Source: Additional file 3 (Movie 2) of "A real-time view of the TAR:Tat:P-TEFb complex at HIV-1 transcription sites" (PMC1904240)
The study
The authors use photobleaching (FRAP) in living human U2OS cells to study how the viral activator Tat and the cellular kinase Cdk9, a subunit of the elongation factor P-TEFb, behave where HIV-1 RNA is made. The cells stably carry an HIV-1 reporter whose RNA has 24 MS2 binding sites.

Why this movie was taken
It is an example FRAP recording of Cdk9 with the reporter activated by Tat. Cells were transfected with Cdk9-GFP, MS2-mCherry (which marks the tagged RNA and so locates the transcription site, a spot in the nucleoplasm) and Tat. Cdk9-GFP was bleached at that site. Single grey panel, presumably Cdk9-GFP; the MS2 channel is not shown. Wide-field microscopy; stacks every 3 s for 3 min after the bleach. The file has 100 frames, more than this predicts, so the time per frame is unsure, as are whether pre-bleach frames are included and how stacks were displayed. No clock or scale bar.

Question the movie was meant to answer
After bleaching, does Cdk9-GFP fluorescence change at the transcription site, and if so over what time?

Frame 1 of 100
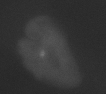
Cdk9-GFP fills the nucleus of this cell and concentrates at one small nucleoplasmic focus, most likely the HIV-1 reporter's transcription site, though the MS2-mCherry signal that would confirm it is not shown. From other work, RNA polymerase II can pause soon after starting at the HIV-1 promoter. Tat binds the TAR hairpin at the start of the nascent RNA and brings in P-TEFb (Cdk9 with cyclin T1); Cdk9 then phosphorylates the polymerase tail and the pausing factors NELF and DSIF, which releases the polymerase into elongation (PMC8302722).

The focus fits that recruitment: many nascent RNAs close together would hold enough Tat:P-TEFb to stand out. It is roughly twice as bright as the nucleoplasm around it, yet it is so small that most tagged Cdk9 still lies elsewhere in the nucleus, a pool that could supply replacements. The slightly dimmer patches are probably nucleoli, with less Cdk9, and the surrounding cytoplasm is near background.

Bleaching destroys the GFP's fluorescence but should leave the kinase in place, so signal can return only as bleached Cdk9 leaves and unbleached Cdk9 arrives. The return therefore measures how long P-TEFb stays. The visible focus suggests a pre-bleach state, but a partial bleach or early recovery would look similar.

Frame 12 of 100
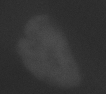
Cdk9-GFP at the presumed transcription site has almost certainly just been bleached. The focus holds steady through frame 10 and is gone in frame 11, while the nucleus keeps its outline. This settles the earlier doubt: frame 1 was pre-bleach. The steady focus beforehand suggests that P-TEFb arrivals and departures were balanced, though constant brightness alone cannot distinguish rapid exchange from stable binding.

Loss this abrupt, greatest at the focus, fits laser bleaching better than release of Cdk9 or a stop in transcription. The kinase is probably still on the Tat:TAR complexes, but dark. The whole nucleus is also about 15% dimmer, and the nucleoplasm just around the site dips by up to a further tenth, fading outward. That is the pattern expected if freely diffusing Cdk9-GFP mixed quickly and most of the hole had already refilled, although a broad bleaching beam and out-of-focus light in wide-field imaging could contribute. Plenty of fluorescent Cdk9 remains. A returning focus would therefore report exchange at binding sites, and by frame 12 it is at most a trace.

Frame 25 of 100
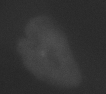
Cdk9 at the presumed transcription site is turning over: unbleached Cdk9-GFP from the nucleoplasm is taking the place of bleached copies. A faint enrichment appears where the focus was by about frames 13 to 16, is clear by frame 19, and keeps growing more slowly to a little under half of its pre-bleach contrast by frame 25. Because the signal returns to the same place, the binding sites evidently survived the bleach, which supports bleaching over loss of the transcription site.

The dip in the surrounding nucleoplasm fills within two to five frames of the bleach, whereas the focus is still climbing well after that. Diffusion may shape the first few frames, but release from binding sites probably sets the pace afterwards. If frames are 3 s apart, the focus is clear again after roughly 25 s, but that spacing is uncertain.

P-TEFb could be exchanging on existing Tat:TAR complexes, or joining new transcripts as polymerases restart; Cdk9 signal alone cannot separate these. A small focus shift could contribute, though the steady reappearance makes it less likely.

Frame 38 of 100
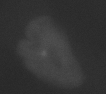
Cdk9 is still exchanging at the presumed transcription site, where unbleached Cdk9-GFP keeps accumulating as dark copies leave. The focus strengthens gradually, from a little under half of its pre-bleach contrast at frame 25 to about two thirds by frame 38.

The nucleoplasm hardly changes meanwhile, so Cdk9 is gaining specifically at the site. This slow rise supports release from bound complexes as the limiting step, since free Cdk9 had already evened out within a few frames of the bleach. At 3 s per frame, replacement has now run for about 80 s, so some P-TEFb probably stays for tens of seconds, consistent with holding by Tat on TAR. Short- and long-lived bound populations could coexist.

A rise in nascent RNA, adding binding sites, or the site moving into better focus could also contribute. Without a plateau, any stably bound fraction remains unknown.

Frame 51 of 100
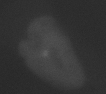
Cdk9 at the presumed transcription site is still recovering, but more slowly, as it approaches a balance in which labelled kinase leaves as often as it arrives. The focus gains gently from frame 38 to frame 51, from about two thirds to three quarters of its pre-bleach contrast, a smaller step than in the interval before. Slowing is expected as dark copies run out: later swaps increasingly replace one fluorescent Cdk9 with another, so turnover continues without adding signal.

If frames are 3 s apart, recovery has now run for about two minutes, with most of the gain in the first 80 s or so, again pointing to P-TEFb staying for tens of seconds. The nucleoplasm keeps its brightness, so imaging itself is bleaching little GFP here.

The focus shifts slightly along with the whole nucleus, as expected for a site anchored in chromatin. Persistent enrichment suggests that Tat:TAR binding sites remain available, probably as transcription continues, though the RNA is not shown.

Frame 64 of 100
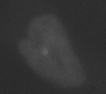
Cdk9 at the presumed transcription site reaches a steady state in this interval, with fluorescent kinase leaving about as often as it arrives. The focus makes its last small gain by about frames 55 to 60, at nearly four fifths of its pre-bleach contrast, and then stops rising through frame 64. A plateau does not mean exchange has stopped: swapping one fluorescent Cdk9 for another is invisible here.

The level of this plateau now matters more than its timing. The bleach removed about 14% of the nucleus's GFP, so a fully exchanged focus could not regain its old brightness. Allowing for that, the focus recovers roughly 90 to 95%, which leaves little room for Cdk9 held longer than the recording, although uncertain display scaling makes this only an estimate. Half of the rise was complete 12 to 13 frames after the bleach, or nearly 40 s if frames are 3 s apart.

The end of the nucleus above the focus broadens along one flank, probably through cell movement or cytoskeletal forces, yet the focus persists inside it. Tat:TAR sites therefore probably remain available, whether on lasting transcripts or on new ones replacing those released.

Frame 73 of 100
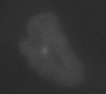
Cdk9 at the presumed transcription site holds its plateau, which fits continuing exchange between bound and free kinase. The focus becomes slightly softer from frame 64 to frame 73: its centre dims a little while it broadens, and the total Cdk9-GFP held there stays the same. It therefore shows neither further recovery nor net loss of P-TEFb. A small change in focal depth as the nucleus moves would do this, though a slight loosening of the site cannot be excluded.

The nucleus reshapes a little, its upper end extending slightly and its opposite end drawing in, probably under cytoskeletal forces. The focus keeps its place relative to the nuclear indentation and dimmer patches, as expected for a chromatin-anchored site.

At 3 s per frame, the stated three minutes after the bleach would end about now, yet 27 frames remain. If the 90 frames after the bleach cover only those three minutes, frames are 2 s apart and my earlier times should be cut by a third; P-TEFb residence of tens of seconds would still be plausible.

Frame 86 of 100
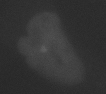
Cdk9 at the presumed transcription site shows little net change, as expected if bound and free kinase keep exchanging in balance. From frame 73 to frame 86 the focus stays distinct, with a slip of a few percent in brightness that is comparable to the scatter between frames.

Recovery ended about 30 frames ago, after some 45 to 50 frames of rise. A large Cdk9 population with only slightly longer residence should have kept raising the focus, so any copies still dark are probably few or held much longer. Imaging bleaching can hide little, because the nucleoplasm has dimmed only by a few percent since the plateau began.

The nucleus reshapes gently: the lobe beside its indentation becomes rounder and better defined, and the focus shifts slightly in the same direction as that lobe. The site therefore probably moves with the surrounding chromatin, while Tat:TAR complexes or other binding sites there continue to hold P-TEFb.

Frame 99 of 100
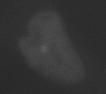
Cdk9 at the presumed transcription site ends the recording close to its plateau, probably still exchanging with the free pool. The focus remains distinct from frame 86 to frame 99, with at most a slight fading that a small change in focus could explain. The upper flank of the nucleus bulges slightly and its opposite end draws in, while the lobe beside the indentation keeps its shape. The site therefore still offers P-TEFb binding places, and the gentle reshaping does not disturb them.

Across the movie, Cdk9-GFP does return after bleaching, over tens of seconds, much more slowly than the nucleoplasm levels out. As I recall the published FRAP analysis, which I could not check, Cdk9 stays about 71 s with Tat but only about 11 s when PMA and ionomycin activate transcription without Tat, which would support Tat on TAR holding the kinase. This single cell cannot show that difference, nor whether Cdk9 leaves alone, with Tat, or with the released transcript.

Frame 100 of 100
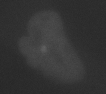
Cdk9 at the presumed transcription site does not measurably change in this last step, so the movie ends with the binding sites still occupied and probably still exchanging kinase with the nucleoplasm. The focus looks slightly more compact than at frame 99, but that is within the flicker between frames and does not indicate a late gain of P-TEFb.

The nuclear outline, including the lobe beside the indentation, is unchanged from frame 99.

The recording therefore answers its question for this cell: Cdk9-GFP returns to the site over tens of seconds and then levels off. The return looks nearly complete at its best once the GFP lost to the bleach is allowed for, and the focus ends somewhat dimmer than that. Whether a small fraction stays bound longer, and the exact time scale, would need more cells, a known brightness scale and a confirmed frame interval.

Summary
Tat on the TAR hairpin of nascent HIV-1 RNA recruits P-TEFb, whose Cdk9 subunit helps release paused RNA polymerase II. Before the bleach, Cdk9-GFP fills the nucleus and concentrates at one focus, presumably the reporter's transcription site. The focus is steady to frame 10 and lost in frame 11, when bleaching has probably left Cdk9 in place but dark. The nucleus as a whole loses about 15% of its signal, and a shallow dip around the site fills within two to five frames. Unbleached Cdk9 returns to the site by frames 13–16, is clear by frame 19, reaches half of its eventual gain by about frame 23, and accumulates ever more slowly until about frames 55–60. The focus then stays distinct to frame 100, softening and fading slightly. At 3 s per frame, half of the rise takes nearly 40 s and the whole rise a little over two minutes; at 2 s per frame, about 25 s and 90 s. Recovery that long outlasts the levelling of the nucleoplasm fits release from binding sites as the limiting step. The nucleus shifts and reshapes gently, and the focus moves with it.

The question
Yes: Cdk9-GFP returns to the same site over tens of seconds. Frames 10 and 11 show the loss, frames 13–60 the return, and frames 60–100 the plateau with a slight decline. The focus regains nearly four fifths of its original contrast, or roughly 90 to 95% after allowing for GFP lost across the nucleus, so at most a small fraction of Cdk9 seems to be held longer. The movie answers clearly that signal returns, but only partly how fast, because the frame interval is uncertain. In the paper's companion recording, GFP-Tat also reaches half of its rise 12 to 13 frames after its bleach, as expected if Tat and Cdk9 exchange on a similar time scale, though two cells cannot show that they leave together. The missing MS2-mCherry channel leaves the site's identity presumed. One cell without a Tat-free comparison cannot show that Tat causes the slow exchange.

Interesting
1. The recovered focus is slightly broader than the compact pre-bleach focus, by about 5 to 15%. Cdk9 could occupy a loosened gene array or transcripts around it. A ring-like look at frame 64 is not seen when neighbouring frames are averaged, so it is probably noise. Confidence is low, since focal drift could also broaden the focus. High-resolution imaging of Cdk9, MS2-tagged RNA and reporter DNA would test it.

2. Cdk9 is lower by about a fifth in patches beside the site, and these persist throughout. They are probably nucleoli with few Cdk9 binding sites (moderate confidence). Whether the site truly lies near a nucleolus is uncertain in wide-field images. A fibrillarin marker and 3D distances across many cells would test both points.

3. The lobe beside the nuclear indentation becomes better defined by frame 86 and keeps that shape to frame 100, and the adjoining edge curves inward, while the focus persists. Cytoskeletal forces could reshape the nucleus without disrupting P-TEFb binding. I am fairly sure of the shape change, but not of its cause; rotation or light stress could contribute. Unbleached controls, lamin and actin markers, and mild actin inhibition would help separate these.

